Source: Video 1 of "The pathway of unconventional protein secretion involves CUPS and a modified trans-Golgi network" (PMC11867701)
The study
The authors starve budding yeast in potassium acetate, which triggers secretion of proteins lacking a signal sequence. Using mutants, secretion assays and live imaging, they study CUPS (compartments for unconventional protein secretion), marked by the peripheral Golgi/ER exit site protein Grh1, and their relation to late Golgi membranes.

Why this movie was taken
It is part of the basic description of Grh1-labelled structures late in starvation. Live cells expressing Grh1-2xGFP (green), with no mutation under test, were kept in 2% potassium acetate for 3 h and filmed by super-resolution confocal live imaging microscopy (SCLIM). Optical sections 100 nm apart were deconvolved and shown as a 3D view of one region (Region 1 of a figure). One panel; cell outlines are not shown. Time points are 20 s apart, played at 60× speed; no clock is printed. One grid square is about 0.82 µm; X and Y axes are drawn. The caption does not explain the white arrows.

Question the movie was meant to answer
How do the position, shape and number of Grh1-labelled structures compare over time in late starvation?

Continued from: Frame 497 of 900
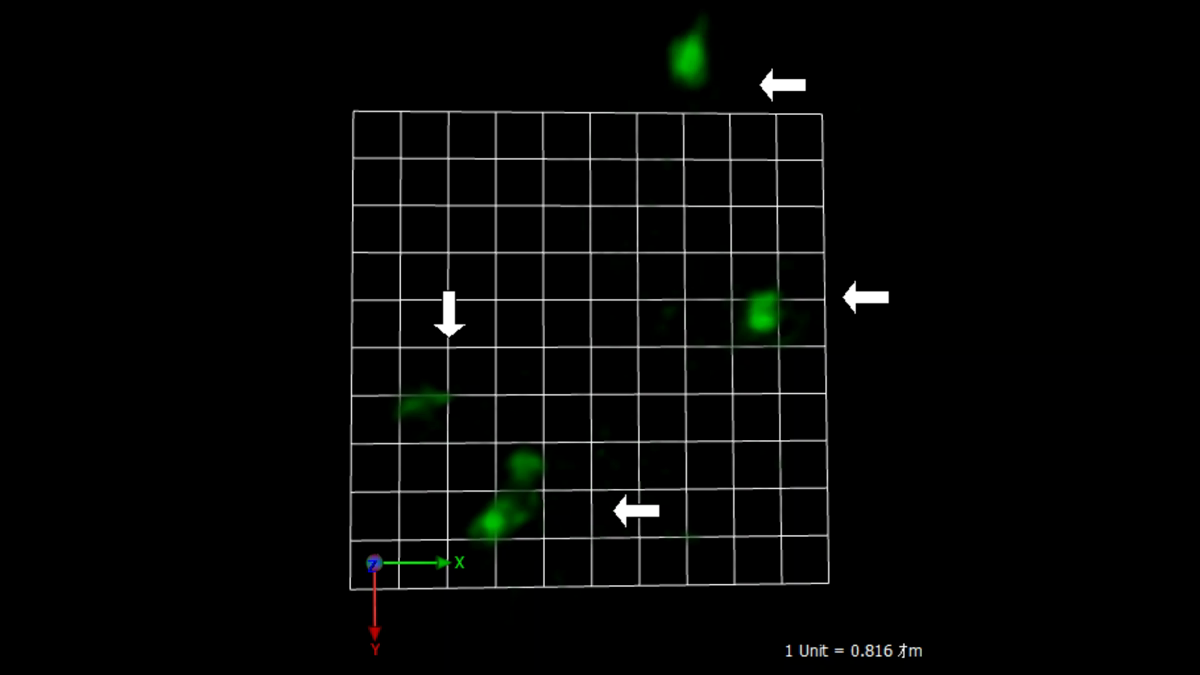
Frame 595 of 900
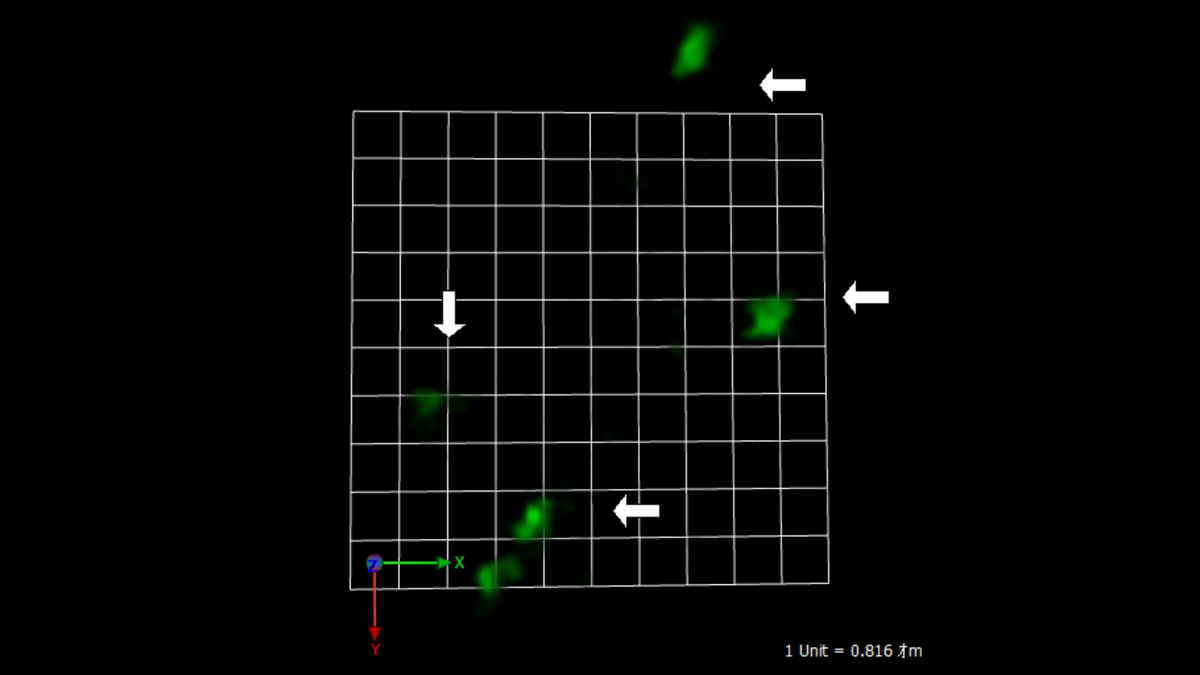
The starved cells keep five Grh1 bodies over a little more than 3 min, as the smallest body keeps swinging round the middle one. It comes within about 0.9 µm, their edges joined by weak signal, then draws away to 1.3 and, 40 s after the approach, 2 µm. It crosses back by about 1.8 µm to another side and closes gradually to about 1 µm. No extra body appears after that approach, which further favours the small body having wandered, although 20 s sampling still hides exchanges.

In the last 20 s a body again lies across from where the small one was. The middle body, the brighter of the pair, probably stays within 0.1 µm of its place while the small one passes it by about 1.8 µm, because each then keeps its brightness. A shared shift of about 1 µm would require the two to exchange brightness as well, so it is less likely. That one body jumps so far while its neighbour stays put points to a difference in anchoring, not to flow carrying both. The upper body fragments into dim lobes, regathers and ends faint, perhaps spread or deeper. The isolated bodies only reshape in place, one becoming angular and notched, so confinement still varies while number holds.

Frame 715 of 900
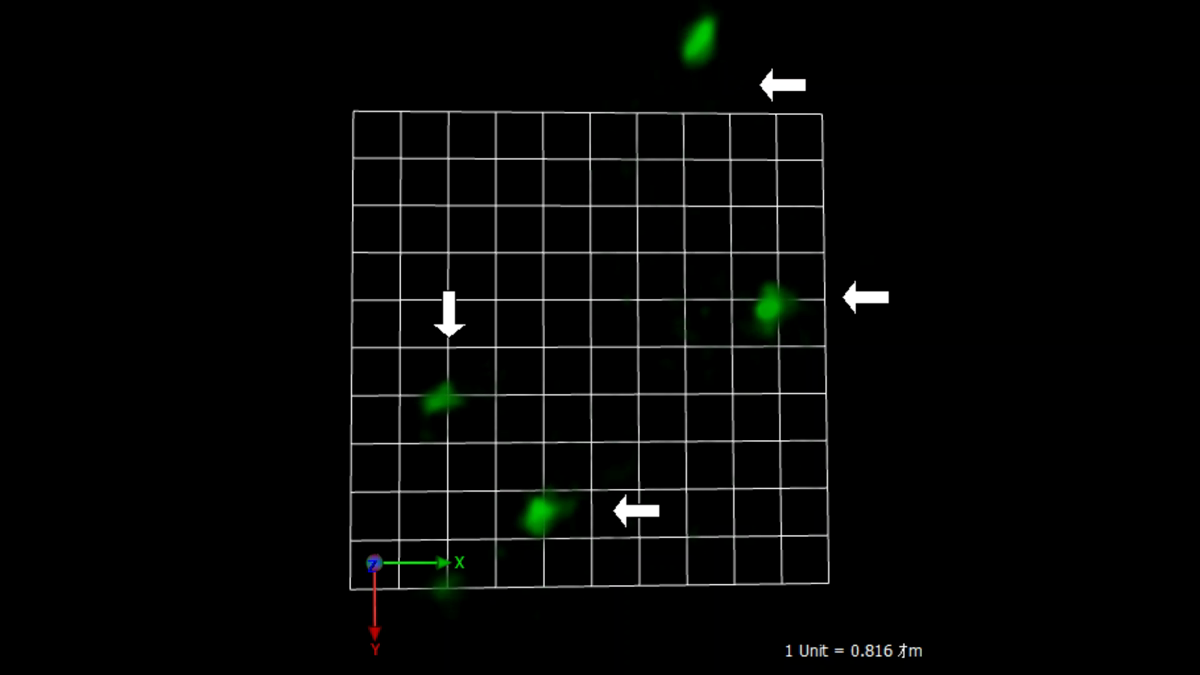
The starved cells show their strongest fusion candidate so far, but it does not last. About 40 s in, only four Grh1 bodies can be told apart: the smallest is no longer separate, and the middle body is brighter and broader with a short tail. Its signal is then close to the sum of the two, so the small body was probably overlapping or joined to it and had not faded. By the next view, 20 s later, two bodies lie about 2 µm apart with no link between them; after another 20 s they are only 1.2 µm apart, joined by a weak strand. The small one may have passed above or below its neighbour, docked briefly, or fused and pulled away again; one label and 20 s sampling cannot tell these apart. The strand would fit a stretched tubule or a row of vesicles, but could also be blur. Because it appears after the pair had already parted, it is not a remnant still holding them together.

The small body then swings round to the other side, stays about 1–1.4 µm away, crosses back and recedes to about 2 µm, fading. Depth or spreading could explain that fading, because the upper body of the group, dim and loose earlier, has now regathered and brightened. The isolated bodies reshape almost in place, one becoming compact, so loose and compact forms still look interchangeable.

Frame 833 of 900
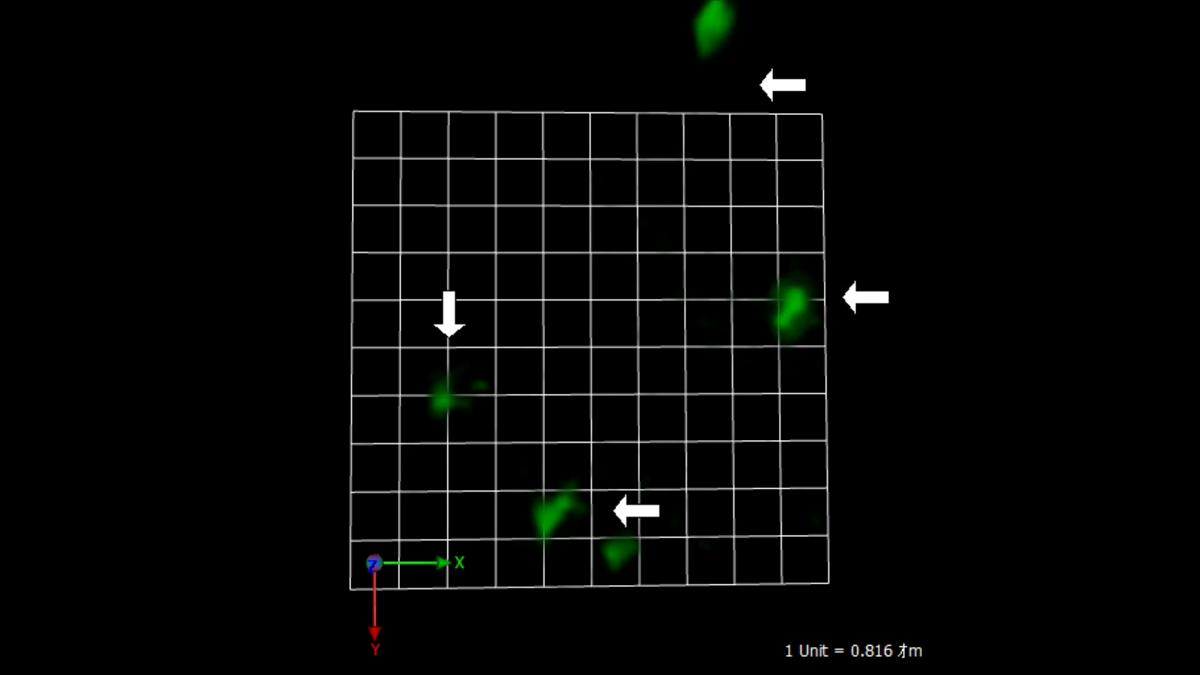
The starved cells keep their Grh1 in the same arrangement over almost 4 min, but the smallest body, fading when last described, makes another close contact and regains signal. Within 20 s it lies end to end with the middle body as one continuous elongated structure, its centre only about 0.8 µm away. It then backs off to nearly 1.4 µm, still connected by at most a weak haze, returns to 0.9 µm, and separates for good in this interval. Docking or brief fusion is possible, overlap in depth is another reading; the middle body keeps no extra signal afterwards, so no lasting fusion follows. Its earlier dimming was probably spreading or depth, not lasting Grh1 loss.

The small body next moves round to the far side in successive steps of 0.8–1.1 µm, reaching about 2 µm, and then hovers there, 1.1–1.8 µm from its neighbour and near 1.1–1.3 µm in the last three views. This could be a temporary tether or a crowded pocket of cytoplasm.

The upper body of the group stays put but alternates between compact and gapped forms, ending with a faint satellite about 0.7 µm away; budding or a thin tubule is possible. One isolated body broadens into several lobes around dim gaps, then shows a bent bright core in weaker signal, as a tubule-vesicle cluster might. Both isolated bodies creep about 0.35–0.4 µm, only partly in the same direction, so slow cell drift may explain some of their motion.

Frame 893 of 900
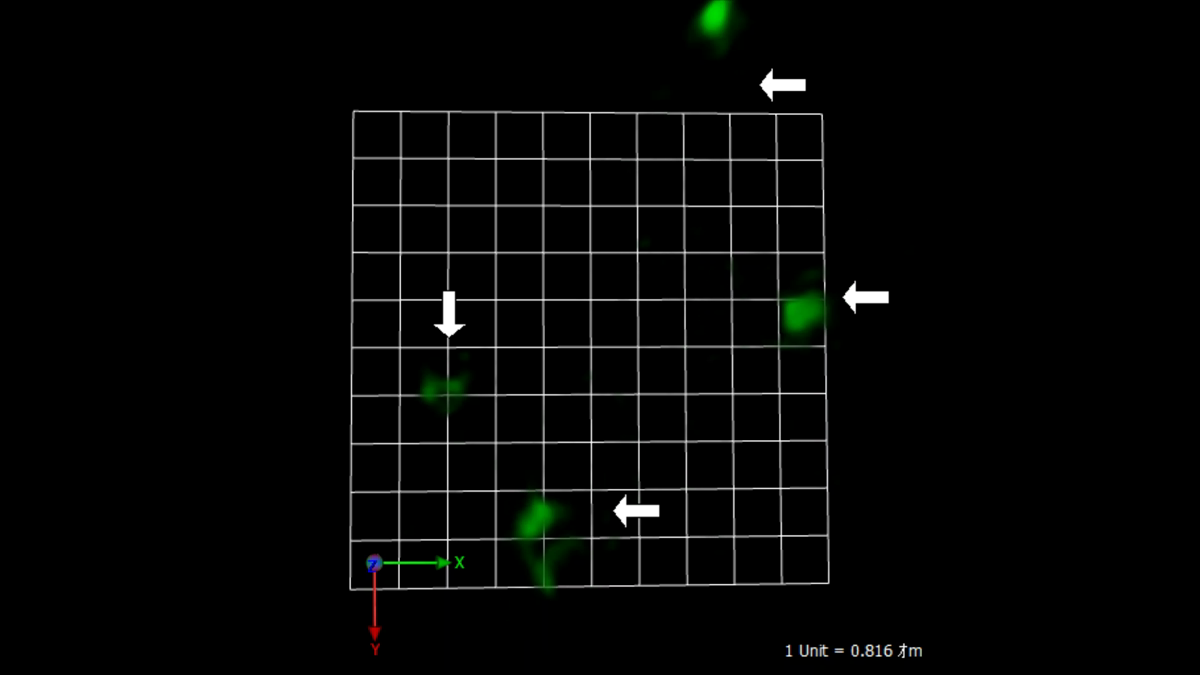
The starved cells end the movie with the same five Grh1 bodies, after about 30 min of wandering and reshaping without a lasting merger or division. Over these last 2 min, the smallest body approaches the middle one to about 0.9 µm, moves about 1.5 µm to lie 1.7 µm away, then repeats the approach and retreat. In the last step it spreads into a dim, forked shape with arms up to nearly 1 µm long, its edge meeting the middle body. Probably a tubule-vesicle cluster is unfolding; contact may be real or overlap in depth, and its outcome lies beyond this view.

The upper body's satellite does not persist, so it does not support lasting budding; the body ends as two joined lobes around a notch. The isolated bodies again reshape nearly in place. Late CUPS here thus look stable in number but not in form or, for some, position. Grh1 exchange, relation to late Golgi and secretion itself remain untested by this single label.

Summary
These yeast, starved for 3 h, hold most detectable Grh1 in a few large bodies, consistent with CUPS. Earlier electron microscopy described CUPS as tubule-vesicle clusters, about half of them engulfed by a saccule after 2.5 h of starvation, and Grh1 is needed to export Acb1, which lacks a signal sequence (PMC4868542). Over about 30 min, five bodies persisted while remaining pliable. They alternated between compact, lobed, ring-like and forked forms, often between views 20 s apart. Two isolated bodies reshaped nearly in place, typically moving less than 0.1 µm per view, but crept about 1–1.6 µm over the movie. In the loose group the gap between the upper and middle bodies widened from about 1.3 to 2.5 µm by 8 min and stayed above 2 µm, after which both kept to their own neighbourhoods. The smallest body kept making reversing steps of up to about 1.8 µm, yet was never measured more than 2.1 µm from the middle one. That pair came close to or into contact near 9.5, 14, 20.5 and 24 min, and was distinct again within 20–40 s each time. At the end the smallest spread into a forked shape against its neighbour, outcome unseen. Wandering through crowded cytoplasm probably explains these encounters; secretion itself was not observed.

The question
The movie answers clearly for number and shape in this region, and partly for position. Grh1 bodies stay at five, as in frames 1, 181, 417, 595 and 893, apart from brief views soon after frames 595 and 715 when two coincide or join. Shape is unstable: one isolated body goes from a dim-centred form (1) to a ring with a lobe (181), an angular, notched form (595) and a compact block (893). Position varies between bodies: the smallest moves widely (417, 595, 893), the middle one less, the upper and isolated ones slowly. The arrows point to the three slowest bodies from the start and to the middle one from about 10 min; they may mark the less mobile structures, but this is unexplained. Without cell outlines, number per cell and true anchoring cannot be judged. With one region and no earlier starvation stage, generality and change from early starvation remain open.

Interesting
1. Grh1 bodies repeatedly meet without lasting fusion. When the small body was not separate near 20.5 min, the merged signal was close to the sum of both, and the middle body's average signal hardly changed over the movie, so no net Grh1 was gained. They may lack stable tethers or fusion machinery, or fuse only briefly. I am confident about separation, unsure about contact. Photoconverting Grh1 in one body and imaging faster would show exchange.

2. Mobility differs: typical moves per 20 s are about 0.6 µm for the smallest body, 0.3 µm for the middle, 0.1 µm for the upper and under 0.1 µm for the isolated ones. The upper body is about as bright as the smallest yet moves five times less, so amount of Grh1 alone does not set mobility. The isolated bodies end about 1 µm farther apart in this view, so shared drift alone does not explain their creep. Differences in anchoring to ER or in available space are guesses; confidence is moderate. Cell-outline, ER and vacuole markers, 3D tracking and acute actin depolymerization would test this.

3. Bodies loosen, dim and regather reversibly, with transient rings and strands. This could be one membrane cluster opening and closing, which would suit cargo or membrane exchange. Shape change is well supported; the mechanism is not, since rotation, depth and Grh1 exchange remain possible. FRAP, a second CUPS membrane marker and correlative electron tomography would separate these.

